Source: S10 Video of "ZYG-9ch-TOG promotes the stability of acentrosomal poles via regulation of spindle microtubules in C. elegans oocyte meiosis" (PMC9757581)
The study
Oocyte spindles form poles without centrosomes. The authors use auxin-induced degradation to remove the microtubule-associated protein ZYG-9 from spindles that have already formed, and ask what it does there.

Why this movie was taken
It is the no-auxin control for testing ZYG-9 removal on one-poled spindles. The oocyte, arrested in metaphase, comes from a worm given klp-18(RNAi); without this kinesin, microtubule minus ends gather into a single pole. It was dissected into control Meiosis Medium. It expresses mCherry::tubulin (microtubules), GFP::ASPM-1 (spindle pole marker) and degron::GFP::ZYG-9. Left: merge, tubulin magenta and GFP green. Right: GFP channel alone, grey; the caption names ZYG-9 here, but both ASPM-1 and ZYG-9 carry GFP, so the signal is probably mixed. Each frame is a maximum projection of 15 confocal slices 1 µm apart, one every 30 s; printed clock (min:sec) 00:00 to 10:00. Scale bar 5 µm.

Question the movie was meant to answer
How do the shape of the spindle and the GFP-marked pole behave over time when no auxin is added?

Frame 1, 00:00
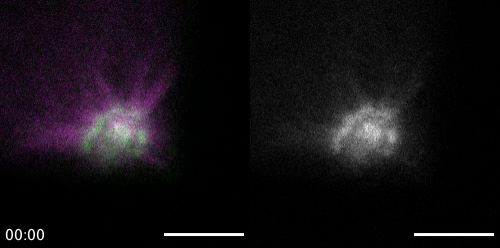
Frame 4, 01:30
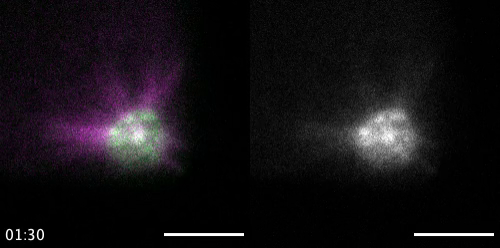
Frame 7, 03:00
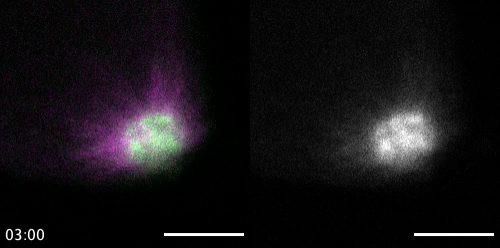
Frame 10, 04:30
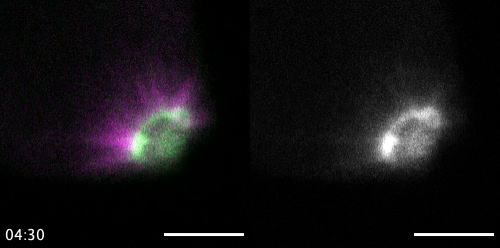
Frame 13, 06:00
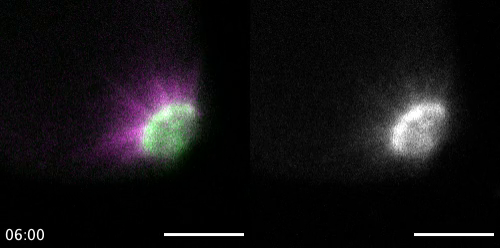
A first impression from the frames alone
The aster changes from a tubulin-centred radial form to a GFP-filled pole with microtubules on one face. In frames 1-5 the spindle has a tubulin-rich centre partly bordered by GFP, and bundles leave in several directions, including a short one toward the nearby oocyte corner. From about frame 9 the pole body is GFP-rich and relatively tubulin-poor, a bright rim lies on the cytoplasmic face, and nearly all bundles leave from that face. A single explanation would be that the monopole is a polarised cup or cap rather than a symmetric aster: first seen roughly along its axis, with bundles pointing toward or away from the viewer, then seen from the side. This would also link the bundle swing, the arc, the fading central focus and the later brighter rim. The alternative is real polarisation: bundles facing the cortex are lost and GFP material collects behind the minus ends. The appearances are seen; the cup and both explanations are inference.

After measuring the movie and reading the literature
One-poled spindle turns one-sided near egg's edge
In one worm egg cell out of four one-poled spindles filmed, fibres that at first spread in several directions end up only on the inner side as the spindle comes closer to the cell edge; whether it rolled, was squeezed or truly rearranged cannot be told from flattened images.

The deciding test, a 3D reconstruction, cannot be run on these projections, and one test went against my own reading, so the cause stays open.

When the kinesin KLP-18 is missing, the worm oocyte builds a spindle with one pole. In this oocyte, 1 of 4 monopole movies, fibre bundles that first spread in several directions end on one side. Background-corrected tubulin anisotropy rises from 0.16 to 0.57, and the share toward the nearby corner falls from 0.29 to 0.05 by frame 11. Part of this is forced: the gap to the corner shrinks from 2.5 to about 0.9 um, so the measuring ring reaches beyond the cell. Inside the body, which does not suffer from that, tubulin loses its central peak (core/rim about 1.5 to 1.0), then partly regains it.

Three parts of the first reading fail. Early GFP also peaks centrally. The late 'GFP-rich, tubulin-poor' tone is not specific: tubulin/GFP falls about 17% here and about 20% in bipolar control S5. The bright GFP rim does not move steadily outward. The reader also missed that cell outline and spindle both move, and that in frames 10-12 the tubulin shows two foci about 3 um apart, with two GFP patches, which largely merge by frame 15.

My best explanation, at about 45%, is a broad, partly hollow pole that rolls and settles by the corner, where the edge limits the outer side. Roll, cup shape and crowding are inferred. For it: body and halo turn in the same sense, and ring-like or one-sided monopoles appear in S8, S11 and fixed Fig 6C, 6E. Against it: in S11 the pole also nears the cell edge, yet one-sidedness falls; halo matching supports only about 20 degrees of turning; and the transient doubling does not follow readily from one simple rotation. Pure rotation and active remodelling remain at about 20% each.

Fig 6B prints this oocyte, so the change is visible in the source paper, though the text calls the pole stable with a single ASPM-1 focus and mentions end-on rotation only for bipolar spindles. I found no account of cortex-linked one-sidedness in klp-18 monopoles in the passages read. What is left as new is a description of one oocyte: timing, edge approach and a brief two-foci stage. It is chiefly a caution about judging 'no change' from projections.

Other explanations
1. Pure rigid rotation of a cup, axial to side view (the reader's single explanation): about 20%. For: common turning sense; S11 in reverse order without crowding explaining it. Against: halo matching only 20 degrees, transient two foci, cell edge moves. The required test (one 3D rotation mapping early onto late) cannot be run.
2. Active polarisation or remodelling, with cortex-facing bundles lost: about 20%. For: corner share 0.29 -> 0.03, two foci with matching GFP patches. Against: part of the share loss is forced by the cell edge; the bright GFP faces the cytoplasm in frames 11-19 rather than collecting behind; whole-body T/G drift matches S5; 0 of 3 other movies.
3. Edge and display effects alone (ring outside the cell, bleaching, saturation): about 10%. For: the ring overlaps the cell exterior, S5 ratio drop, saturation. Against: core/rim change and double focus lie inside the body.
4. True transient splitting of the pole as the main event: about 5%. For: two tubulin and two GFP foci in 1 of 4 monopole movies with this course (split then merge). Against: two-peak profiles also occur in S11 (dip 0.51-0.65, frames 18-21), S8 and S9, so a shell seen edge-on can look double.

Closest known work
Nearest: PMC9757581 (opened). Same oocyte; Fig 6B shows the appearance, text calls it stable, rotation described only for bipolar spindles. Left as new: the measured timing (one-sidedness largely by frame 11), the approach to the cell edge, and the transient two-foci stage in this one oocyte.
PMC8963883 (opened): klp-18(RNAi) monopoles intact in 119/119 without auxin; dynein needed to hold the pole. No one-sided change found in passages read.
PMC4481507 (passages): monopoles with minus ends central, plus ends out; no cup described in passages read.
PMC7571700 (passages): klp-18 oocytes extrude chromosomes into a polar body in 17/20; no pole geometry in passages read.
PMC11398696 (passages): radial description, ASPM-1 at the single pole.
PMC13455592 (passages): bundles emanate from the ASPM-1-rich monopole; no cortex-linked asymmetry found.
PMC5614648, PMC9851561: abstracts only, not opened.

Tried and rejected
Frame-by-frame display gain: rejected. Specific whole-body tubulin loss: rejected, S5 drops as much. Cortical crowding as a general cause: not supported, S11 goes the other way. Progressive rim displacement: no trend. In-plane rotation: axes suggest 40-70 degrees, halo matching 20; not established. Focus: sharpness index falls 0.0030 to 0.0012 in S10 against 0.0040 to 0.0027 in S5; it depends on brightness, so an extra loss of focus or depth in S10 is not excluded. Cytoplasmic signal at a fixed patch falls 31.6 -> 5.4 (tubulin) and 15.6 -> 6.9 (GFP), which bleaching, movement or depth could give. Duplicate frames: not formally tested in S10; S8 and S9 show clock 0:00 in both frames 1 and 3. Six searches for monopole shape or orientation found no cup-shaped or cortex-polarised klp-18 monopole in titles, abstracts or passages read.

